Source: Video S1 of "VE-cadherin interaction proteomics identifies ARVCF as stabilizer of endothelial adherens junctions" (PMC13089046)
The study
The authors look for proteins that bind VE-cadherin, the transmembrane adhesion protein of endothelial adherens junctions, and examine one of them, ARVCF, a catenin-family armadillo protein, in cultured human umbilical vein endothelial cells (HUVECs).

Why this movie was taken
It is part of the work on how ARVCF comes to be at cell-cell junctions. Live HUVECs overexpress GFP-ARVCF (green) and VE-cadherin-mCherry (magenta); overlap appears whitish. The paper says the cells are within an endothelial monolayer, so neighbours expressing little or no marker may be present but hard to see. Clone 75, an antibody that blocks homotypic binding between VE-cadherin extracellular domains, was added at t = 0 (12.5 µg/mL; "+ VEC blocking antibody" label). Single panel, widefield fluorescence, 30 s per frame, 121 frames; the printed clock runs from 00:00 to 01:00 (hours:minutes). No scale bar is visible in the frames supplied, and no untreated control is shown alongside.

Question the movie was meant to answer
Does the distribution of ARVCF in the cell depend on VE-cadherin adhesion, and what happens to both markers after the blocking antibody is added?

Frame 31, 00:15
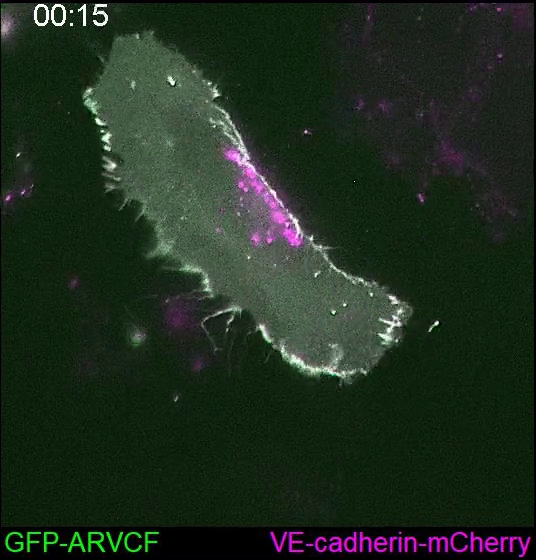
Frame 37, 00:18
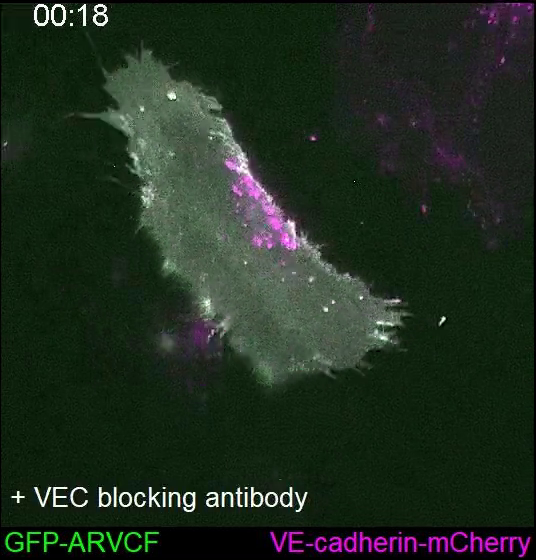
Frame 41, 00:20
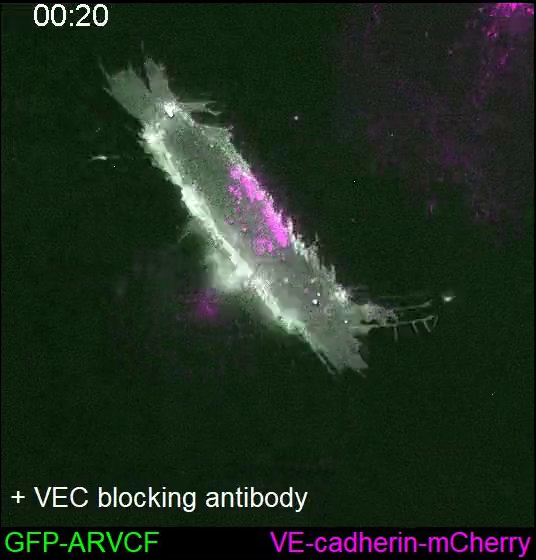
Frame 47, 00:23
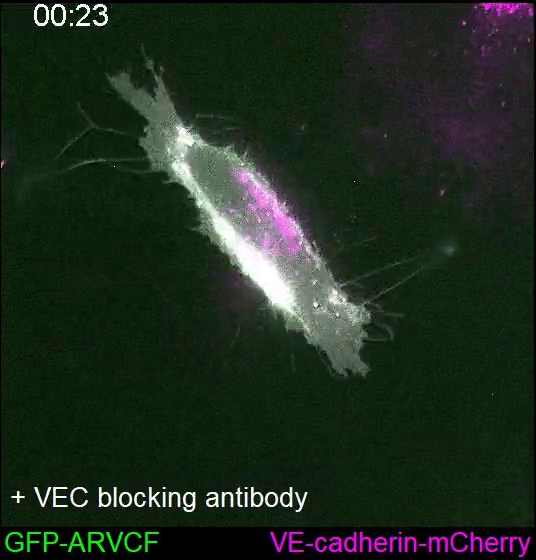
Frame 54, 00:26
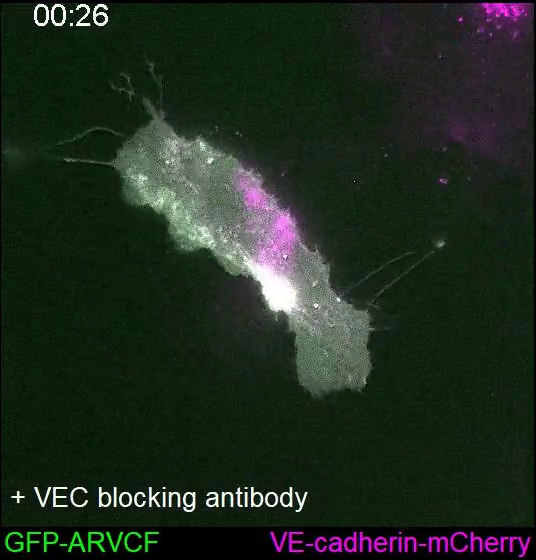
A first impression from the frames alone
Objects outside the cell travel with the collapsing margin. The frames show a defocused VE-cadherin-rich body holding nearly still beyond the lower-left flank for the first 15 minutes. From about 00:17 it shifts toward the cell and stays just outside the retreating margin until it fades near 00:23-00:24. The dual-marker spot beside it blurs and seems to shift the same way before disappearing. The notes do not explain this. I infer that something outside, perhaps an unlabelled or overlying neighbour, is still mechanically coupled while VE-cadherin bonds are blocked. The coupling could be residual tethers, N-cadherin, PECAM-1 or nectins. If so, the collapse is partly dragging a neighbour and is not a clean separation. Attached debris is the main alternative.

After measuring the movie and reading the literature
Dim neighbour moves with one collapsing cell
In one movie, minutes after an antibody that blocks VE-cadherin adhesion is added, dim material beside a bright endothelial cell, most likely a faintly labelled neighbour, moves about 16 µm toward where that cell's edge withdraws, but whether it is pulled or contracts by itself cannot be told.

What cannot be settled comes first. This is one event in one movie, seen for one of three visible dim neighbours. No membrane marker, z-stack, force test or control antibody exists for it, and the first reader's own refuter is partly met: the body begins to move before the flank beside it has withdrawn.

What is seen is real. A blurred body rich in VE-cadherin-mCherry and poor in GFP lies outside the lower-left flank, drifting only slowly before antibody. Between frames 34 and 44 it moves 72 pixels, about 16 µm, and stops against the flank (scale from Fig. 4A). The picture shifts 5-6 pixels and sharpens at frame 32, when antibody was added, but later a reference spot stays within 2-3 pixels while the body moves. Drift is excluded.

Three points change the first account. The body belongs to a constellation of puncta. It is not towed at fixed distance: the gap closes from about 23 to 9 pixels before body and flank sweep together at frames 40-44, and the trailing dual-marker spot moves faster than the body, as in a cell whose far side lets go. And it does not fade for good: dim signal persists on that side in 83 of 85 frames after frame 36, drifting left until it is about 70 pixels from the cell. An earlier, cruder test separated this poorly from optical halo at frames 50-58, and identity across frames 37-56 is inferred.

The best reading is a faintly labelled neighbour that drew in against the bright cell, stayed beside it for minutes and then spread away. Whether contact carried force is close to even. For it: the upper-right cell keeps its outline until after frame 44, so this was not a field-wide contraction. Against it: the neighbour's own recoil explains the closing gap, the upper-left puncta were not seen to approach, and the upper-right cell later withdrew away. The dual spot may be debris on a fibre. No molecule can be named.

The paper reports only that junctional ARVCF is lost. Fig. 4A jumps from 1 to 15 minutes and misses the transit; supplement text, Figures S1-S5, does not cover it. The other two movies lack antibody. The nearest paper opened shows endothelial cells pulling neighbours through intact focal junctions; what remains new is only the possible persistence after acute blocking. The result is a modest caution that loss of junctional marker need not mean immediate separation. Membrane dye on all cells, z-stacks, a control antibody and a second adhesion block would test it.

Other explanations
1. Neighbour contracts on its own toward its last anchors near the border, with no intercellular force. For: faster trailing spots, narrowing gap, body moving before adjacent flank withdraws. Against: near-common travel at f40-44, past the original flank line. Likelihood 0.35.
2. Debris or cell fragments on retraction fibres. For: the dual spot sits on a thin fibre; a dot off the right tip is on such fibres. Against: many puncta and a broad late patch. About 0.5 for the dual spot, 0.15 for the body.
3. Stage drift or refocus. For: shift at f31-32, blur from f37. Against: UR4 fixed within 2-3 px during a 72 px move. 0.03 for the motion; defocus contributes to the disappearance.
4. A defocused lobe of the bright cell itself. Against: almost no GFP in the body. 0.05.
5. The saturated dual-marker patch at f42-60, about 30 px from the body, is a surviving adhesion, or equally a folded thick edge; saturation prevents a test.

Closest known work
Nearest opened: PMC4947187 (passages), HUVEC focal adherens junctions move toward the cell that pulls harder; leader cells pull followers. Same: one endothelial cell drawing on another. Differs: working VE-cadherin junctions, no acute block. PMC3946293 (passages): endothelial cells pull on each other through VE-cadherin bridges and take up partner material; could explain small dual puncta, needs homophilic VE-cadherin. PMC2845098 (passages): stress fibres of neighbours linked through discontinuous junctions; VE-cadherin knockdown reduces the link. PMC7815704 (not opened): junction-associated lamellipodia, possibly relevant to late spreading. Left as new: only that, in one event, a probable neighbour stayed beside a collapsing cell for minutes after acute VE-cadherin block. Searches 22-24, 27, 29, 34, 35 gave no direct match, in open titles and abstracts only.

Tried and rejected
Stage drift as cause (rejected). Template tracking of the body from f37 (lost in defocus; replaced by excess centroids and maxima). Fixed-line margin measure (fails at f37-39). Threshold-60 gap for f33-36 (wrong region). First late-haze sector test (weak against halo), redone with smoothing and a stricter distance band. My earlier statement that the upper-right cell contracts at the same time: withdrawn, since its outline holds to f44 and only internal spots move. Bright patch as residual adhesion (saturated). Generality to other neighbours (1 of 3). Repeats in other movies (no antibody).

